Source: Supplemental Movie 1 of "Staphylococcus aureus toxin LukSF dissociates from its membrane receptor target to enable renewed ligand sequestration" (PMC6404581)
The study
The authors use fluorescence microscopy to study how a two-part pore-forming toxin of Staphylococcus aureus, made of LukS and LukF, works on living human cells that carry the human C5a receptor (hC5aR).

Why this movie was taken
It is part of the basic live-cell description, with LukS alone and no LukF. Human embryonic kidney (HEK 293T) cells express hC5aR fused to monomeric GFP (green, marks the receptor). The added toxin part is mS*, a LukS mutant (K281C, Y113H) carrying an Alexa Fluor dye (red; the movie legend says Alexa 595, probably Alexa Fluor 594, while a figure legend says Alexa 647). Imaging is by TIRF, which excites only about 100-130 nm next to the coverslip, at low laser power, one 50 ms exposure per channel about every 2.5 s. There is one panel and two clips in sequence: before toxin (label "No toxin") and after adding mS*. Recorded for about 13 min, shown at 100x speed; no clock or scale bar is visible in the frames supplied.

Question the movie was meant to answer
Does red signal appear on the cells after mS* is added, and if so where and when, and how does its distribution compare with the green receptor signal?

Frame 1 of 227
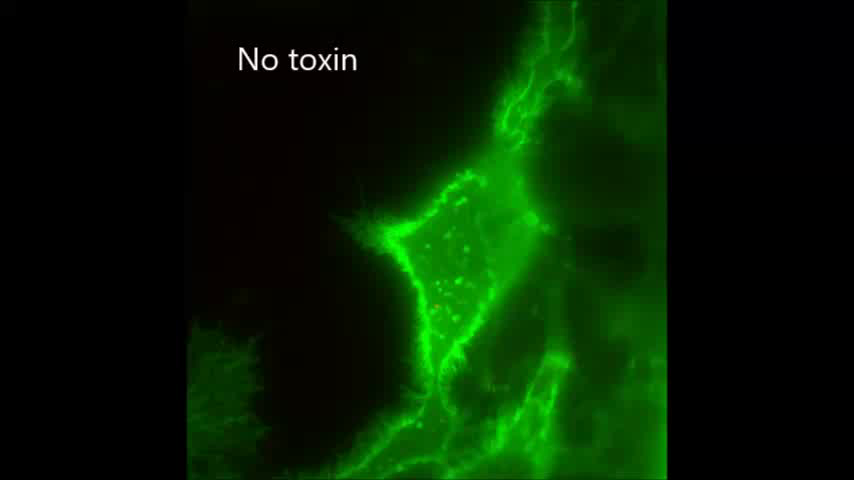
The HEK 293T cells here carry hC5aR-mGFP, a seven-pass receptor that normally lets neutrophils sense the complement fragment C5a. Staphylococcus aureus exploits it: in earlier work LukS docks on hC5aR, then recruits LukF, and alternating subunits assemble into an octameric pore. HEK cells naturally make little or no hC5aR, so the transfected receptor supplies the docking site. With labelled LukS (mS*) alone, the experiment isolates the docking step, and no complete pore is expected.

At this point the cells are in their untreated state. The receptor has reached the plasma membrane, since GFP forms an even sheet across the attached underside of the central cell and extends into fine, filopodia-like protrusions at its corner and edges. The margins are brightest, probably because folded or upturned membrane packs more receptor into the TIRF field, so brightness there need not mean denser receptor. Small GFP spots on the underside could be receptor clusters or vesicles close beneath the membrane; one frame cannot separate these. Neighbours are dimmer, through lower expression or looser attachment.

The toxin channel is essentially empty. One faint speck within the central cell precedes any mS*, so it is probably autofluorescence and sets the baseline for judging later binding.

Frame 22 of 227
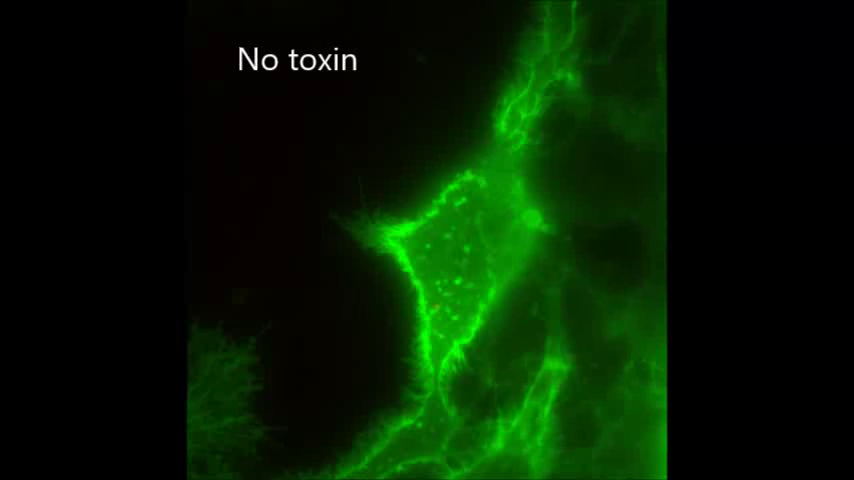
The untreated cells keep their receptor stably at the surface while the membrane remodels slightly at one edge. hC5aR-mGFP spots on the central cell's underside hold their positions and number over roughly a minute, which makes freely roaming vesicles less likely. They are more probably receptor held at fixed sites, such as long-lived clathrin structures, or small membrane folds; without a second marker these cannot be told apart.

On the flank facing its neighbours, the central cell swells a small knob into a larger rounded, receptor-lined bulge. This is probably a bleb, where pressure pushes out membrane locally freed from the actin cortex, though a curling ruffle could look similar. The fringed cell at the far left edge shows no clear change of outline; its fine fibres only look crisper because the recording sharpens partway through. Because the flank bulge grows before toxin, similar edge activity later cannot by itself be credited to mS*.

The toxin channel stays empty apart from the same stationary speck, so the baseline holds.

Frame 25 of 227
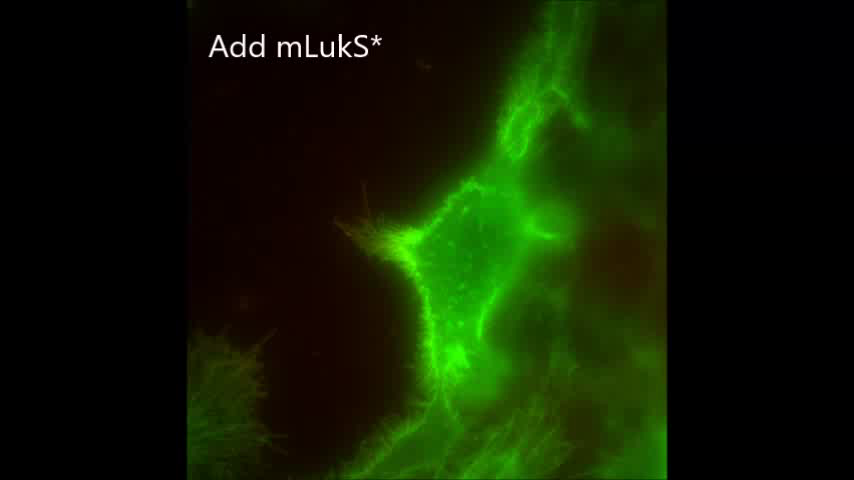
MS* has now reached the cells and already lies wherever receptor-bearing membrane is open to the bath. Its signal is strongest on the central cell's corner, at the bases of the fine protrusions where receptor is also bright, and along the free edge. It is weaker on the protrusion tips, the upper and lower neighbours and the fringed far-left cell. This fits early docking on hC5aR. Beneath the central cell, toxin signal barely exceeds that of bare glass although receptor is plentiful, probably because mS* must diffuse into a narrow cleft to reach it. Toxin looks most conspicuous on the outer fibres partly because their GFP is weak. A faint haze over bare glass and between cells is probably unbound mS*, though a display change between clips could contribute.

The clips are separated by an unknown gap, across which the whole field also shifts slightly. The central cell gained blurred, receptor-lined swellings on its right flank and near its lower neck, probably blebs rising above the TIRF layer. Its basal spots are fewer and lower in contrast, while the far-left cell stays equally crisp, so a general loss of focus is unlikely. The lower neighbours replaced bright receptor-lined borders with parallel streaks, so their attached membrane rearranged too. With edge bulging already present before toxin, none of this can be credited to mS*.

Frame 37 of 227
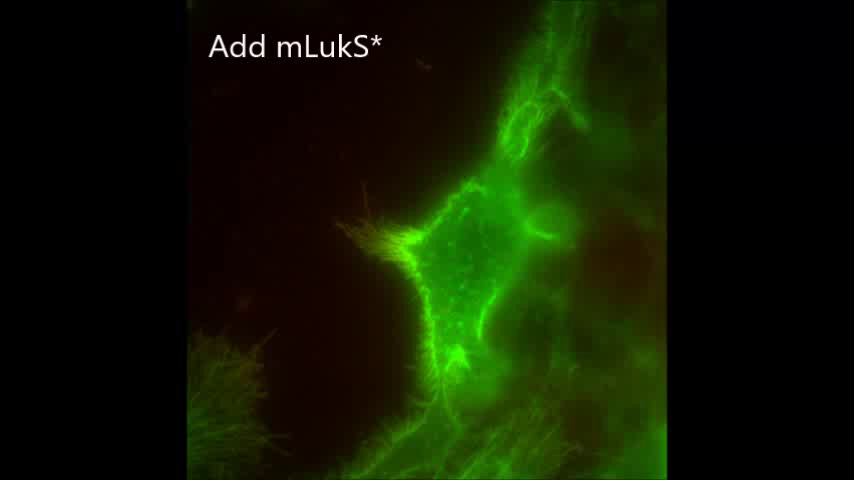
MS* is slowly accumulating on receptor-bearing membrane that is open to the bath. Over roughly half a minute, its share of the signal rises slightly along the central cell's corner protrusions and over the fringed cell at the far left edge, while bare glass stays almost unchanged. This favours toxin held by cells, probably on hC5aR, over a general rise in free dye. The GFP signal dims slightly, probably from bleaching, which exaggerates the shift in colour balance, so the gain in toxin is modest.

The central cell's underside still shows no clear toxin signal, although receptor is plentiful there. That is consistent with slow entry into the cleft beneath the cell, but strong GFP could also hide a small amount.

The cell keeps its attached outline and most basal receptor spots stay in place, so early binding brings no obvious receptor regrouping. The bulge on its right flank persists with a rounder rim, as expected of a bleb.

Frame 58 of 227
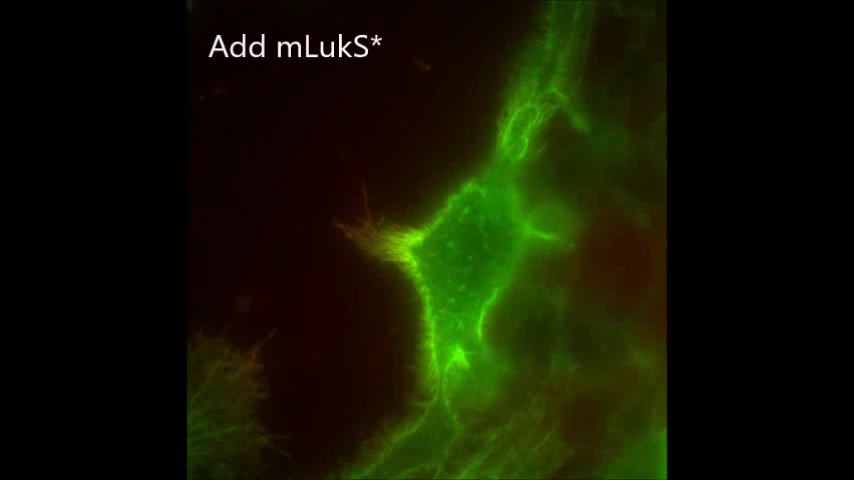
MS* keeps building up gradually on the exposed receptor-bearing membrane. Over about another minute, toxin comes to dominate the outer ends of the central cell's corner protrusions and the fringed cell's margin. Toxin's share also rises along the central cell's free edge, with no sudden step. Continued docking on unoccupied hC5aR is the likeliest cause. GFP also fades across the cells, probably mostly by bleaching, so some of the shift reflects receptor signal lost rather than toxin gained.

The area beside the central cell's right flank also looks more toxin-rich, though little receptor signal is visible there. This could be free mS* between cells or out-of-focus toxin on a weakly expressing neighbour, so it is not good evidence of binding without receptor.

The underside remains mostly receptor signal, keeping slow access to the cleft plausible. Most basal spots stay put and the cell neither rounds up nor detaches, so docking so far causes no obvious damage or large-scale receptor clustering.

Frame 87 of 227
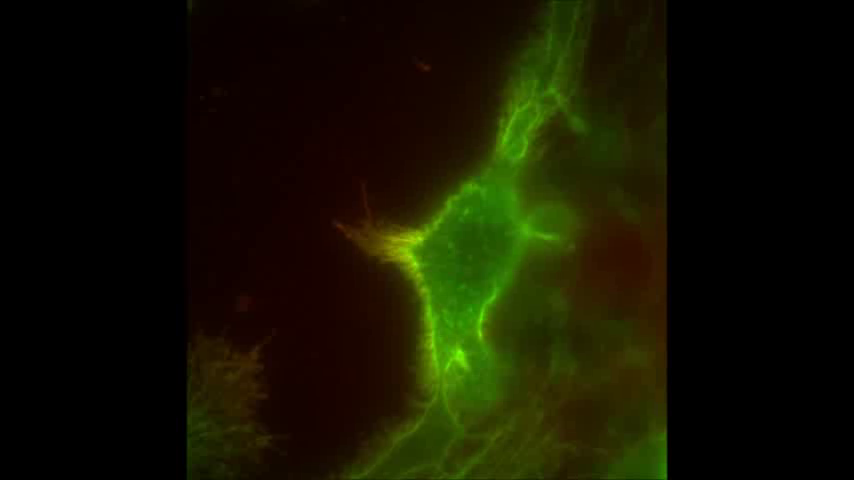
HC5aR continues to load with mS* gradually over this minute and a half or so, with no burst. Toxin brightness itself rises, by about a fifth at the bases of the central cell's corner protrusions and nearly a third along the free-edge fringe, while bare glass hardly changes. This is therefore real accumulation, and GFP fading only exaggerates the shift in balance. The outer fibres stay mainly toxin signal and gain little more. The far-left cell and the lower neighbours gain slowly too.

A few isolated specks on bare glass have also gained a little toxin signal. They may be shed membrane bearing receptor or nonspecifically sticky material, so toxin signal alone does not prove docking on hC5aR.

The central cell's underside remains receptor-dominated, but its weak toxin signal nearly doubles. Some mS* is probably entering the cleft with a delay, although out-of-focus toxin on membrane above could add to it. The basal receptor spots are fainter but in place. The neighbour above changes its receptor-lined loops little, cell attachment is maintained, and toxin docking has no obvious effect on cell shape.

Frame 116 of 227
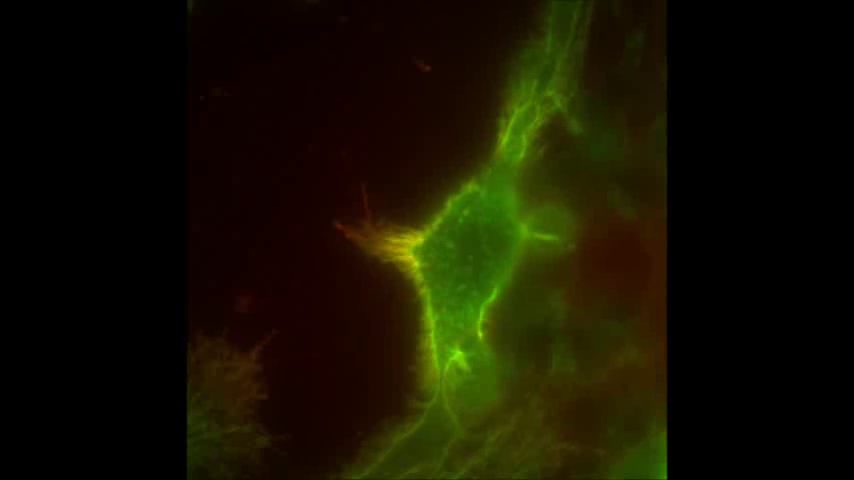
MS* loading of the exposed receptor-bearing membrane continues, only a little slower than before. Over a minute or so, toxin brightness rises by roughly a sixth to a fifth at the bases of the central cell's corner protrusions and along its free edge, and as much over the upper neighbour, while bare glass stays level. Docking has therefore not yet reached a balance between binding and release. The fringed far-left cell gains only slightly, so its overall dimming is mostly fading hC5aR-mGFP. Any dye bleaching would make the true gain larger than it looks.

The underside stays receptor-dominated, yet its toxin signal rises by about a third, consistent with slow entry into the cleft. Its spots show no obvious merging or new toxin-rich vesicles. In neutrophils, the complete two-part toxin enters the cell with phosphorylated C5aR over tens of minutes (PMC5308273). The absence of visible uptake here fits LukS held at the surface, but fading GFP, TIRF's shallow view and the short time make this a weak test.

The upper neighbour narrows its receptor-lined loop slightly at mid-length. The central cell keeps its flank bulge and attachment, so mS* alone still causes no evident damage.

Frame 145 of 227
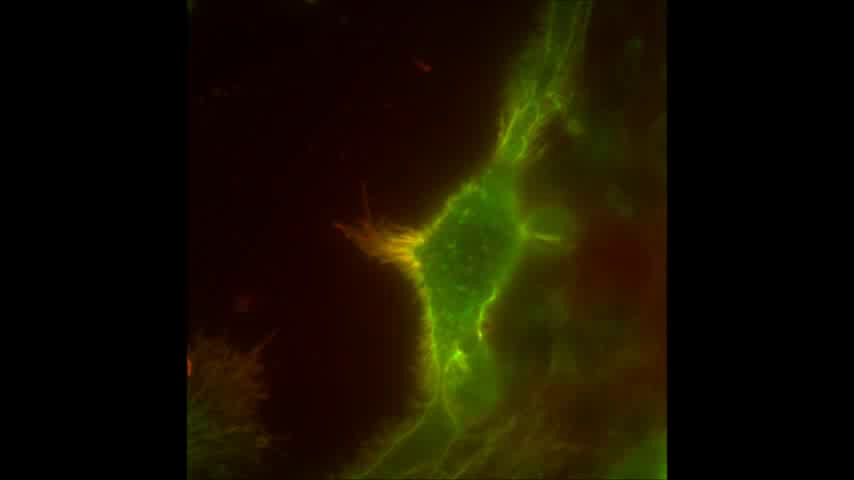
MS* keeps accumulating on the exposed receptor-bearing membrane, so docking on hC5aR is slowing but has not levelled off. Over roughly a minute and a half, toxin brightness rises by about a tenth along the central cell's corner protrusions and free edge while bare glass barely changes. The toxin-dominated zone of the protrusions extends from the tips toward their bases, helped by continued fading of hC5aR-mGFP. Binding to C5aR-expressing cells is very tight in other work, with a dissociation constant near 0.3 nM (PMC3958440). Slow, long-lasting loading is therefore plausible if the toxin is dilute.

The fringed far-left cell behaves differently: a compact toxin-bright body appears at its cut-off outer edge midway through the interval and then stays. Such abrupt arrival is unlike gradual docking; it is probably an mS* aggregate or toxin-coated fragment settling there, though a locally toxin-rich fold or vesicle moving into view is possible.

The central cell's underside remains mostly receptor signal but gains toxin faster in proportion than the exposed edges, as delayed entry into the cleft would predict. It keeps its flank bulge, basal spots and attachment, so longer exposure to mS* alone still brings no visible lysis or receptor regrouping.

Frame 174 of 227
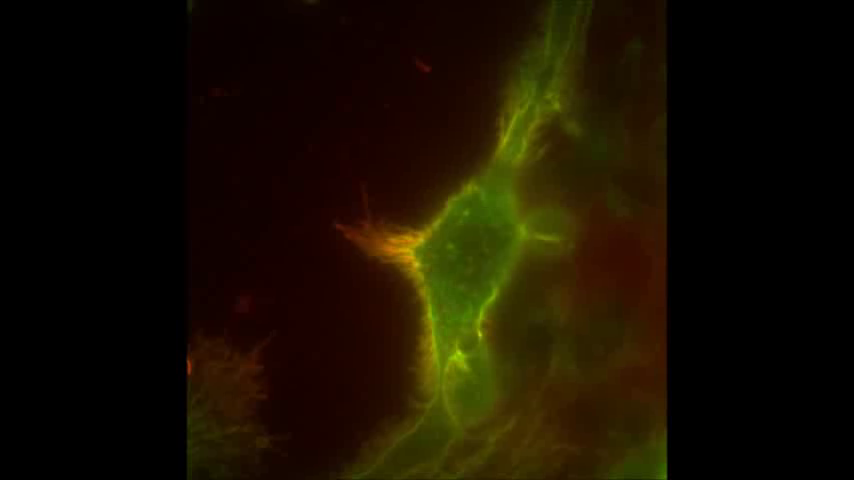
MS* is still docking, now more slowly at some sites. Over roughly a minute and a half, toxin brightness rises by about a tenth along the central cell's free-edge fringe, the upper neighbour's rims and the middle of the corner protrusions. It hardly changes at the protrusion bases, which may be approaching local saturation of the receptor. Because bare glass stays nearly level, the gain belongs to the cells, with fading hC5aR-mGFP adding to the shift in balance.

The middle of the central cell's underside also gains toxin by about a seventh. A few faint toxin-tinged spots coincide with long-standing receptor spots, so they may be receptor sites acquiring mS*, but the compressed recording cannot resolve toxin in a spot separately from its receptor signal. Toxin is probably reaching receptor in the cleft; out-of-focus toxin from membrane above remains an alternative, and uptake is not established.

The toxin-bright body at the far-left cell's edge stays put, which favours a settled aggregate or fragment over a mobile vesicle. The upper neighbour keeps its paired rims at much the same spacing, and the cells remain attached without visible lysis.

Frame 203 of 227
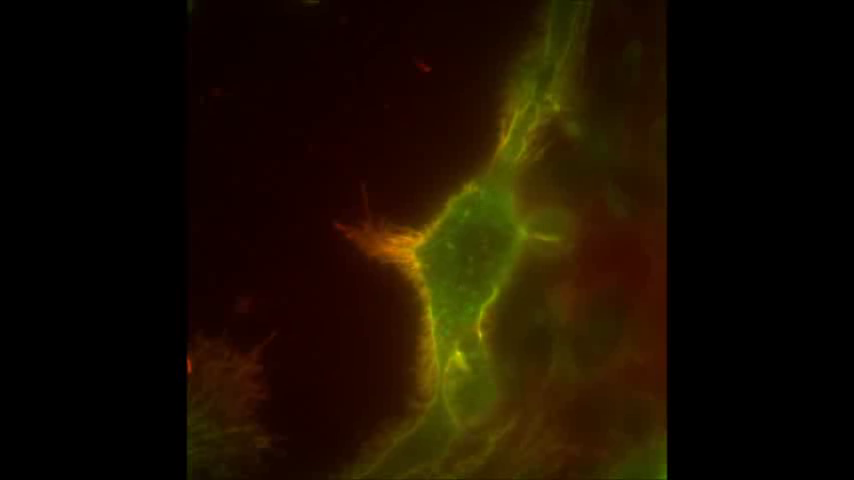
MS* binding is still creeping upward on the exposed membrane and has not become steady. Over roughly a minute and a half, toxin brightness rises by about a tenth along the central cell's free edge and by about a twentieth on its corner protrusions, with the tips almost level. The free-edge and neck regions are now catching up with the corner, which loaded first. hC5aR-mGFP continues to fade, probably by bleaching, so the colour balance drifts faster than toxin actually accumulates.

Under the central cell, toxin signal rises by about a tenth while the surrounding receptor signal dims. The faint toxin-tinged spots remain in place and coincide with long-lived receptor spots, which fits some mS* docking on receptor at fixed membrane sites. Early endocytic structures or unmasked background could look similar, and no spot clearly moves inward.

At the lower neck, the receptor-rich fold keeps its wedge-like form, with small fluctuations but no lasting change. The flank bulge and attachment persist, so mS* alone still causes no visible lysis.

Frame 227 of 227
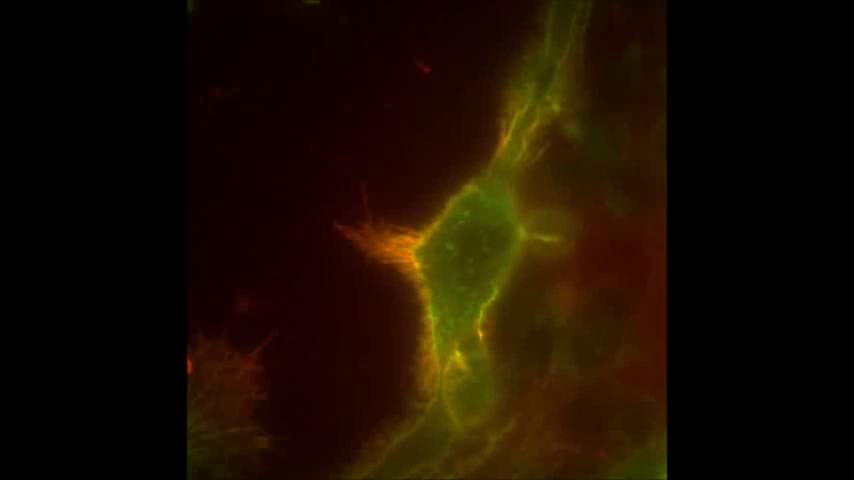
MS* ends the recording still slowly accumulating on exposed receptor-bearing membrane. Over this last minute or so, toxin brightness rises by about a sixteenth along the central cell's free edge and at the protrusion bases, and slightly on the far-left cell, including one fine protrusion; the fibre tips are level. The pace is roughly half or less of that early in the clip, so available receptor or toxin is probably becoming limiting, but no plateau is reached. Fading hC5aR-mGFP adds to the change in balance.

The underside also gains a little more toxin. Its faint toxin-tinged spots stay with the fixed receptor spots, which favours stable membrane sites over moving endocytic vesicles but does not establish docking in the cleft.

Overall, mS* appears early and builds gradually where receptor-bearing membrane meets the bath. The underside starts almost without toxin, gains it later, and ends with less toxin for its receptor than the edges. This supports receptor docking limited by access, but without receptor-free cells the movie cannot prove specificity. The cells remain attached without visible lysis, as expected without LukF to complete the pore.

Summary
HC5aR-mGFP provides LukS with a docking site on HEK cells. Without LukF, docking should stop before a complete pore forms. Before toxin (frames 1-22, about the first minute), the receptor covers the membrane, with mostly fixed basal spots, and the toxin channel is nearly empty. After an unrecorded gap, mS* already lies on the central cell's corner and free edge and, more weakly, on neighbours and the far-left cell by frame 25. Protrusion tips are mainly toxin signal by frame 58. Toxin brightness itself then keeps rising to the end while bare glass changes little. Between frames 25 and 227, toxin above the glass level grows about threefold at the protrusion bases and three- to fourfold along the free edge. The pace falls to half or less of its early value, but no plateau is reached. Receptor signal roughly halves over the same time, probably by bleaching, which exaggerates the shift in balance. The underside starts near the glass level, gains toxin later and stays receptor-dominated or evenly mixed to frame 227, roughly 9-11 min into the clip, consistent with restricted entry beneath the cell. Cells remain attached, without visible lysis or large-scale receptor clustering. In the companion recording of the same cell after LukF was added, the corner protrusions finally swell into round vesicles; nothing like that appears here. Times are estimates from frame number.

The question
The movie answers this partly. mS* signal does appear on cells: it is absent in frames 1-22, present on corner protrusions and free edges at frame 25, and rises continuously through frame 227. It overlaps hC5aR-mGFP, and its absolute signal is strongest at the receptor-rich protrusion bases. The proportions differ, with toxin dominating the fine outer fibres and receptor the central cell's underside for most of the clip. The spatial pattern and the slow continuing rise are clear. Binding onset and true rate are not, because the gap between clips is unknown and dye bleaching is uncorrected. Receptor-specific docking is likely: in other work, U937 cells bind LukS tightly only when they carry C5aR (PMC3958440). It is unproven here, because there are no receptor-free cells and some specks on glass also carry toxin signal.

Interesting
1. The corner fibres are unusually still. Their tips and the cell corner hold position throughout the toxin clip, so they could be retraction fibres or stable, adherent filopodia. The apparent backward shift of the corner between clips is mostly a shift of the whole field, so retraction is not shown. Low confidence. Continuous imaging across toxin addition, with actin and integrin markers, would separate these.

2. The flank bulge lasts throughout the toxin clip and is still there in the recording after LukF, whereas classic blebs usually retract within a minute or two. It may be a stalled bleb, a stable fold or part of a neighbour. Low confidence. Confocal stacks with membrane and cortical actin markers would distinguish these.

3. Toxin for a given amount of starting receptor is highest on the outer fibres, lower along the free edge and lowest on the underside. The underside reaches half of its rise later than the protrusion bases (about frame 120 against 94). The cleft could limit access, basal receptor could be less able to bind, or protrusions could bind toxin independently of hC5aR; haze also inflates toxin on weakly labelled fibres. Access is my preferred guess, with moderate confidence, because the underside does fill slowly, although out-of-focus toxin above could mimic this. Receptor-free cells, excess unlabelled LukS and bleach-corrected intensities would test specificity; comparing apical with basal uptake, or dextrans of similar size entering the cleft, would test access.

